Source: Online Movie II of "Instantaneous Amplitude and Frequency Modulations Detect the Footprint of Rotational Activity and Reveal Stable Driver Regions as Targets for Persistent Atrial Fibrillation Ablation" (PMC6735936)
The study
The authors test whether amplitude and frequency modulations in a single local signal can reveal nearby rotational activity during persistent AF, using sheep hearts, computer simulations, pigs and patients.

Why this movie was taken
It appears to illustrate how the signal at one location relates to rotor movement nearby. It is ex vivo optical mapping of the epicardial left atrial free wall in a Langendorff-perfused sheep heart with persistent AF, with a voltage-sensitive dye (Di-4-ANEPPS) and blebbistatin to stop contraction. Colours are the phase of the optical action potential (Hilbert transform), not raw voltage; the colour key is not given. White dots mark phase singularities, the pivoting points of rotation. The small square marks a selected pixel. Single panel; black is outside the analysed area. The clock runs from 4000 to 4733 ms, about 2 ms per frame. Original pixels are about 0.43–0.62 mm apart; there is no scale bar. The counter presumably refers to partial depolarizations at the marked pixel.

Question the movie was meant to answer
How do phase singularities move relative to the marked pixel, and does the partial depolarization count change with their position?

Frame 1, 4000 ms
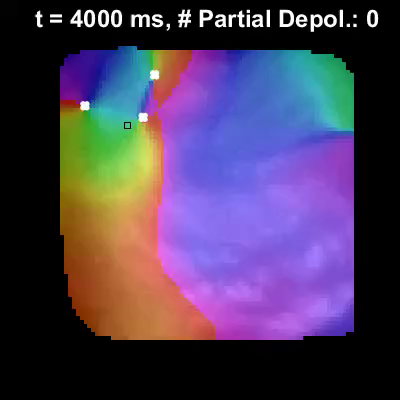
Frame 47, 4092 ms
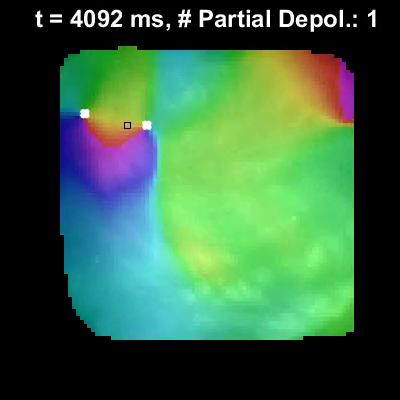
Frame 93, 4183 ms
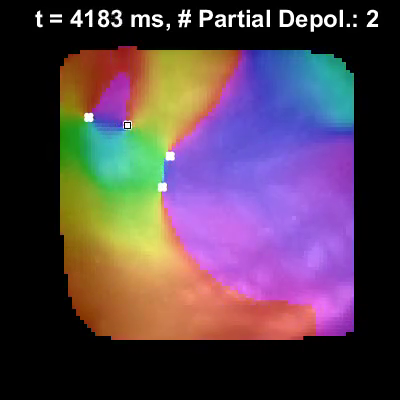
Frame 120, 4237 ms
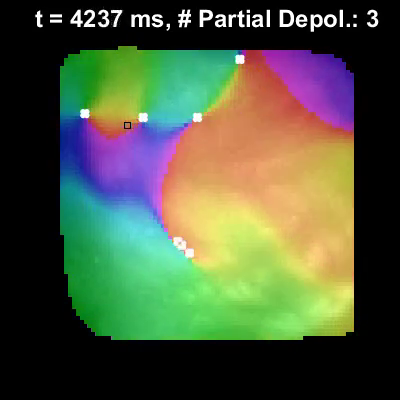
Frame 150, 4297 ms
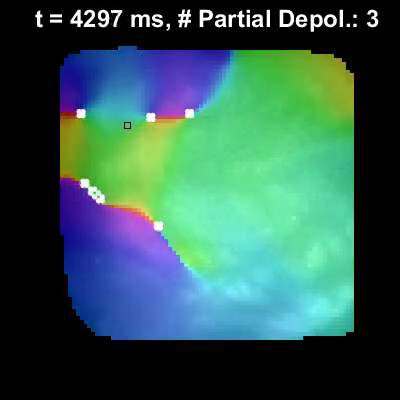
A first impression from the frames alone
Two neighbouring domains run at different rates, close to a 5:4 ratio. Seen: the centre of the larger territory crosses the activation phase at about 4030, 4217, 4404 and 4592 ms, a nearly constant interval of roughly 187 ms. Over almost the same time, joint fronts in the upper channel reach the marked pixel at about 4078, 4233, 4384, 4532 and 4670 ms, about 139-155 ms apart. The notes describe one circuit period and never give the larger territory its own. Established: a steady frequency difference between coupled regions requires intermittent block and phase slips along their border. Inference: the steep upper boundary, its changing delay (blocked, delayed or merged front) and its repeated singularities may be a Wenckebach-like 5:4 exit-block border of a faster source, and not a set of unrelated wavebreaks. The movie covers less than one full repeat, so the ratio is provisional.

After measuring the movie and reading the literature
Fast corner and slower territory, no fixed 5:4
In this fibrillating sheep atrium a small upper-left region beats about 20% faster than the large right-hand region, and the two lose step at irregular moments rather than in a repeating five-to-four pattern.

What could not be done comes first. There is no raw voltage, the test for singularities on the border failed its own control, and the slip analysis covers one recording.

The rate difference is real. In the 733-ms clip the upper left completes 4.9 cycles, the marked pixel 5.1 and the large territory 4.0. The territory is uniform with a sharp left border. The 5-s parent movie gives 34 activations upper left and 28 at the centre, with intermediate regions at 30-32; in its first second most of the field is near 6 Hz. The paper's own traces show the same order, and its spectrum of the marked pixel has a 6.5-Hz peak plus a smaller, lower one. The pixel is an imperfect clock: the paper counts seven partial depolarizations there, not five.

The two regions do lose step: six net slips in 5 s on the direct path, matching the difference in beat counts. That part of the reader's idea stands, though any lasting rate difference requires it. The 5:4 Wenckebach part does not stand. The ratio ranges from 1.08 to 1.41, 5:4 locking is 0.05, and unmatched upper beats come 6, 7, 4, 4, 4 apart and then not at all for seven intervals. One cycle of drift in a short clip will look like 5:4 (inference). In the clip the territory is entered from below, after the lower left, and not across the upper border.

I considered whether a growing delay along that side route could replace block. From 3400 to 4430 ms no beat is lost on any of the four detour paths while lag grows past one cycle. Front tracking then spoke against it: the first beats would need 29 and 59 ms for 55-79 mm, partly running backwards; only two beats give a clean forward passage on all four paths; from 4193 ms the paths disagree. Loss-free windows are also uncommon, 5-7 of 36 per path. It remains a minor possibility. A separate source outside the view is at least as likely.

Sharp rate patches also appear in 2 of 4 other movies, one from the same sheep. Frequency domains in sheep AF are established, and the paper plots this rate difference at single pixels. What remains is that the slips in this one recording are irregular. Their cause is untested.

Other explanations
1. Stable 5:4 Wenckebach exit block, about 7%.
 For: 4.90 versus 4.02 cycles in the clip; upper-to-centre timing shifts steadily (3, 35, 62, 96, 130, 141 ms).
 Against: only 22% of windows lie within 1.225-1.275; 5:4 locking over 5 s is 0.05; slip gaps do not repeat. Steady drift is also what two unlocked rates give. A smooth centre rhythm does not argue against block: a simulated 5:4 block with the observed delays gives 174-201 ms.

2. Wenckebach-like sequences of varying ratio, about 30% (a possible mechanism of the best explanation).
 For: the slips exist, and pixel-to-lower-left pairings of 117, 122, 118, 125, 165, 209 ms are followed by a reset to 102 ms (from a check times).
 Against: no slip is found on that path at 3600-4440 ms, so the apparent dropped beat there is a pairing ambiguity.

3. Two independent sources, one outside the view, about 30%.
 For: centre regular at 180 +/- 9 ms, maximum 202; early detour transit too fast for one wave.
 Against: the lower left leads the centre with smooth isochrones.

4. Lengthening detour delay as the main cause in the clip, about 15%; evidence as above.

5. Phase or filter artefact as the source of the rate difference, under 5%: the paper's optical traces agree.

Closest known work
Nearest opened: PMC3465829 (review, read by keyword). It describes well-demarcated frequency domains in isolated sheep AF, from failure of 1:1 conduction away from a fast source. Same: adjoining regions at different rates with conduction breakdown. Different: no beat-by-beat slips for this recording. What is left as new: one recording's slip timing, and that it does not repeat as 5:4.
- PMC6735936 (source, opened): plots the rate difference pixel by pixel.
- PMC9928018 (opened by keyword): high-resolution frequency mapping in pig AF; no slip analysis in the passages returned.
- Memory only, not opened: sheep ventricular work (Zaitsev and colleagues, about 2000) on neighbouring domains at small-integer ratios with Wenckebach-like block. A lead, not a test.

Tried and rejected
- Locking at 5:4, 6:5, 4:3, 7:6 over 5 s: 0.04-0.09, none holds. In 4000-4733 ms 6:5 is 0.49 against 0.08 for 5:4, too short to mean much.
- Positive control for slip counting: net -6, -4, -2 on direct, channel and bottom paths match 34-28, 34-30, 30-28.
- My first reading, a lengthening 1:1 detour as the main explanation, was demoted after front tracking: early beats cross too fast and later beats depend on the path.
- Do singularities cluster on the rate border? Failed: my detector found only 0-7 singularity-frames per second, although the movie marks white dots in most frames, so it misses visible cases. The question stays untested.
- Movies I and V-VIII were read at 8-10 ms sampling. No raw voltage was available.

